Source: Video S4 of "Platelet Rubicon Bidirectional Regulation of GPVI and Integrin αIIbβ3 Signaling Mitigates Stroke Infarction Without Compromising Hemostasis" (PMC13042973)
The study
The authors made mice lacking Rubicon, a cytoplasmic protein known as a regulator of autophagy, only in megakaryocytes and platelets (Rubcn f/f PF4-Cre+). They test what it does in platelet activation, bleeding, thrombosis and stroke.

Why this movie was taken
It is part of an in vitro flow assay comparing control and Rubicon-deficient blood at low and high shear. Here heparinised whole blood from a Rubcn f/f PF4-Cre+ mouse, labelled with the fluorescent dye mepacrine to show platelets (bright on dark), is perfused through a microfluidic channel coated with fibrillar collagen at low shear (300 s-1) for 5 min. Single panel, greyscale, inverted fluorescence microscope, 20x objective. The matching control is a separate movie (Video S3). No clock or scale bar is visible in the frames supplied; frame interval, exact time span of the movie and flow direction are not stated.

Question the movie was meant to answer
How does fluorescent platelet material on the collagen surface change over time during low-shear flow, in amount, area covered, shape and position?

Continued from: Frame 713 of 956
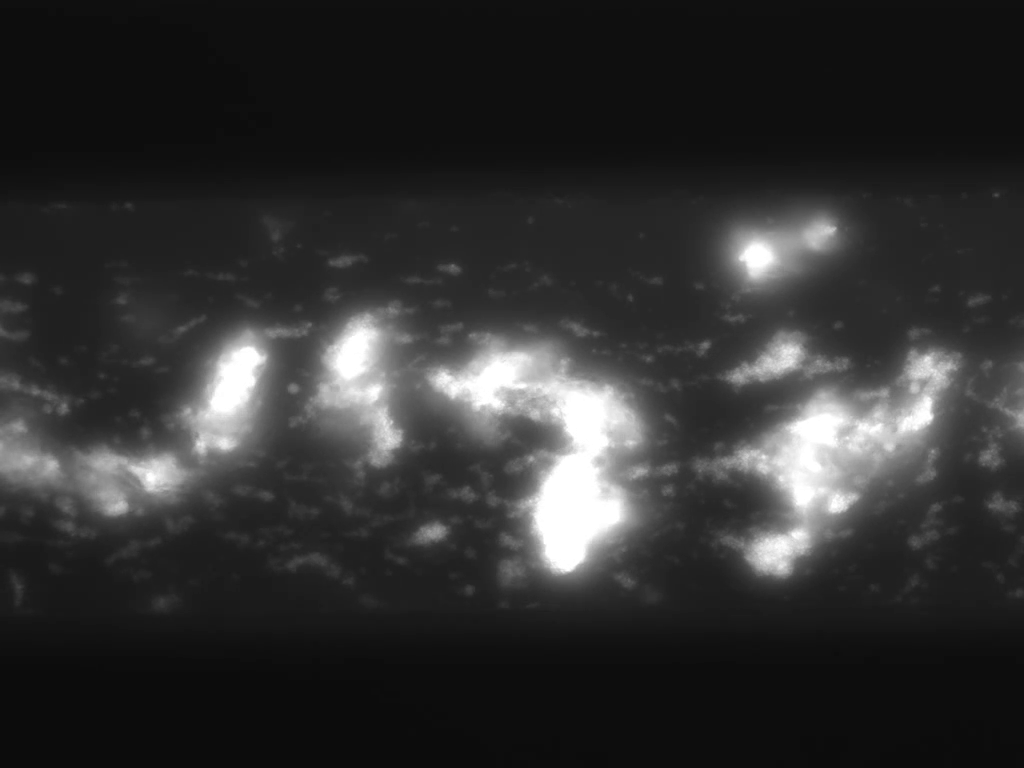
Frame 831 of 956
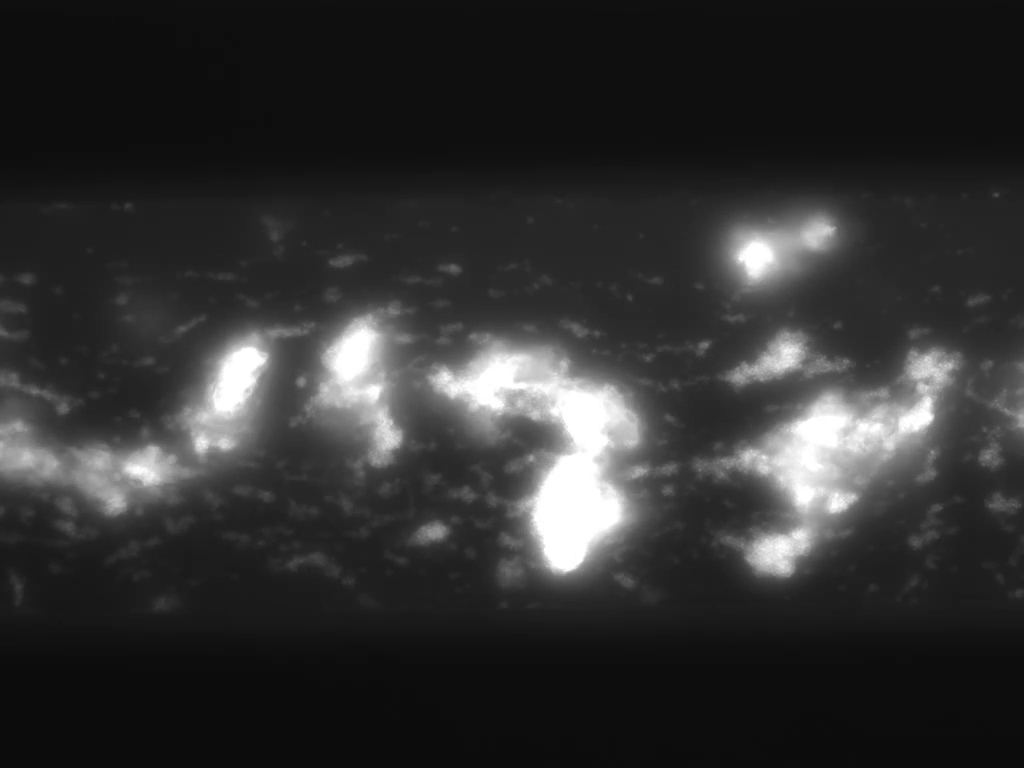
Thrombus growth stays close to a standstill: the platelet masses hold their outlines, and only the oval thrombus and its bridge still widen their saturated area a little. The large cluster and the slanted thrombus dim slightly, and almost no new deposits appear on the collagen between them. Platelets may still add through αIIbβ3 where saturation hides thickening in the tallest masses, but elsewhere gain is balanced by loss of platelets or dye, or by bleaching.

Remodelling continues in the loose mass near the upstream end. Its streaked, stretched edge becomes a compact, grainy focus lying slightly farther upstream, and the whole mass reads as one continuous band. Drag-driven stretching, which I favoured earlier, therefore did not simply continue; platelet contraction, new platelets filling gaps or loss of loose material could explain the shape. On the sparse side, the larger aggregate brightens modestly while the spacing to its partner does not change.

The possible leukocyte beside the slanted thrombus keeps creeping toward the tail side and slightly across the channel, by about one cell diameter. Granulocytes crawling among thrombi on collagen in heparinised human blood average about 0.1 µm per second [PMC8819951], so this pace is compatible with crawling, but this cell carries no marker. Another small round cell passes quickly along the opposite channel edge in the same direction. No large fragment visibly detaches.

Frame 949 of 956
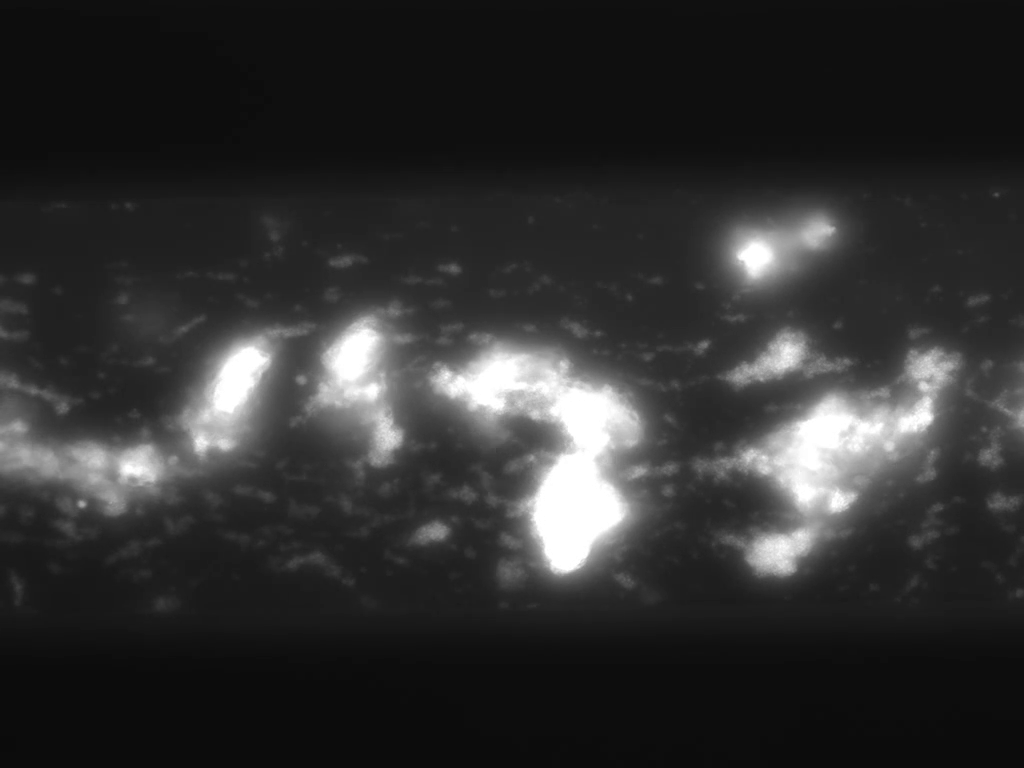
Platelet thrombi are holding rather than growing. The slanted thrombus brightens by only a few percent, back to a level it had already reached, so this is a fluctuation rather than renewed growth; slight repacking, focus or a few added platelets would each suffice. The oval, its bridge and the large cluster barely change, as do the sparse platelets on the intervening collagen. The loose band near the upstream end dims at its grainy focus, which edges farther upstream. Contraction, dye loss or shedding of single platelets could explain this; no large fragment visibly leaves.

Late on, a small round cell enters beside this band and can be followed as one cell moving toward the tail side. Over about 7 s (if the movie spans 5 min evenly) it advances roughly six of its own diameters in steps, with pauses in between. Such rolling or slipping confirms the flow direction inferred from the tails. It could be a leukocyte tethering through PSGL-1 to platelet P-selectin, but neither is marked. The earlier possible leukocyte now stays in place. Whether losing Rubicon shaped this growth still requires the control.

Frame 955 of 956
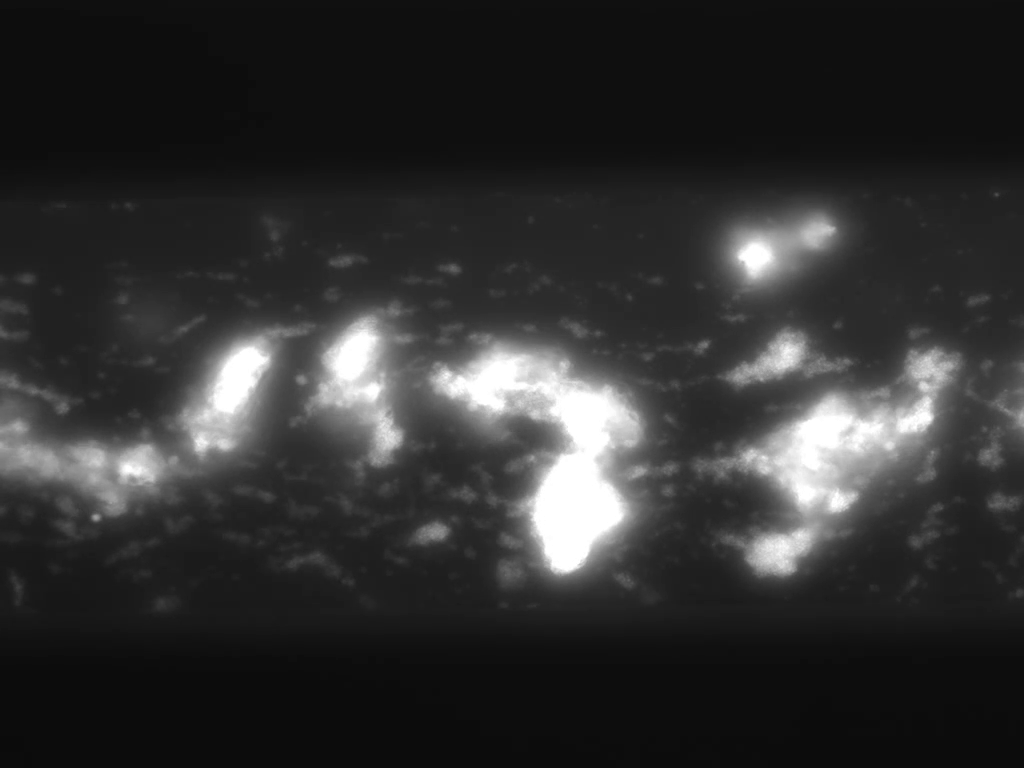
A small round cell is travelling slowly over the edge of the loose platelet band while the thrombi themselves hold still. It can be followed as one cell here: it moves about two of its own diameters toward the tail side and away from the band, barely shifting at first, then making one quicker step before slowing again. If the movie spans 5 min evenly, this takes about 2 s; a cell carried freely near the wall at 300 s-1 would probably have left the view. Bonds that form and break, such as PSGL-1 on a leukocyte with P-selectin on activated platelets, fit this stop-and-go motion, but a slipping platelet or small aggregate remains possible. Its sideways path suggests that flow deflects it around the band's bulge.

The thrombi, sparse adherent platelets and other possible leukocyte do not visibly change, so bonds hold against flow, but so short an interval cannot show whether growth has ended.

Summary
Flowing platelets attach to fibrillar collagen, then recruit more platelets into thrombi. From other work, GPVI signalling and released ADP and thromboxane activate αIIbβ3, which bridges platelets; none of these is marked here. Times assume the frames span 5 min evenly. Blood enters at about frame 13 (4 s) over bare collagen, and blurred deposits show within seconds. By frames 93–125 (29–39 s) hundreds of single platelets and small clumps cover mainly one side of the channel. By frame 359 (113 s) a few sites have become tall thrombi, the spindle-shaped one now a crosswise oval, while many neighbouring platelets stay sparse. By frame 477 (150 s) the oval is bridged to the midchannel thrombus. Total signal then stays within a few percent to frame 955 (300 s) while the masses rearrange. One loose patch slips downstream and is held (frames 205–207), but no large fragment visibly leaves the field.

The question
The movie largely answers it. Platelet signal rises steeply: about five-sixths of the final rise above the blood-filled channel is reached by frame 359, and it is level from about frame 480. Area grows by new attachment until about frame 450, including new streaks on the sparse side; later intervals add few new sites. Shape changes from specks to ovals and bridged masses (frames 125, 359, 477, 713). Most thrombi stay in place, but the small clump's centre moves upstream by about a quarter of the channel width (frames 211–955), and the sparse-side pair moves less. Saturation, halos and possible bleaching or dye release prevent exact amounts or heights, and mean the plateau may be partly apparent. In the one control movie (Video S3), the deposit is much smaller at frames 359–477 and is still rising at the end. That fits faster early growth without Rubicon, but one field of each, with patchy collagen, cannot establish it.

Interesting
1. Accumulation and new adhesion both level off near frame 480 although flow appears to continue. Occupied collagen, spent agonist or balanced loss could explain it. I am sure of the levelling in unsaturated areas, not of its cause. Confocal volume measurement with fresh labelled platelets added late, and a bleaching control, would separate these.

2. Thrombi shift and yield. The small clump and the sparse-side aggregates move upstream (frames 211–949), while a loose patch jumps half its length downstream in about a second and re-arrests (205–207). Contraction, upstream addition with loss behind, or sliding could explain the first; drag on weak bonds probably explains the second. I am sure of both motions. In Video S5 the lower-panel (Rubicon-deficient) deposit at 3000 s-1 gathers into clumps and largely vanishes, so stability deserves testing: sparsely labelled platelets tracked in confocal, with blebbistatin and stepped shear.

3. Round cells move slowly over the surface: one creeps, then holds (frames 565–949), one glides to an aggregate and leaves (635–659), and a smaller one moves stop-and-go (927–955). All drift downstream. They may be leukocytes tethered to activated platelets. I am sure of the motion, but identity is a guess. Ly6G and CD45 labelling with P-selectin or PSGL-1 blockade would test it.

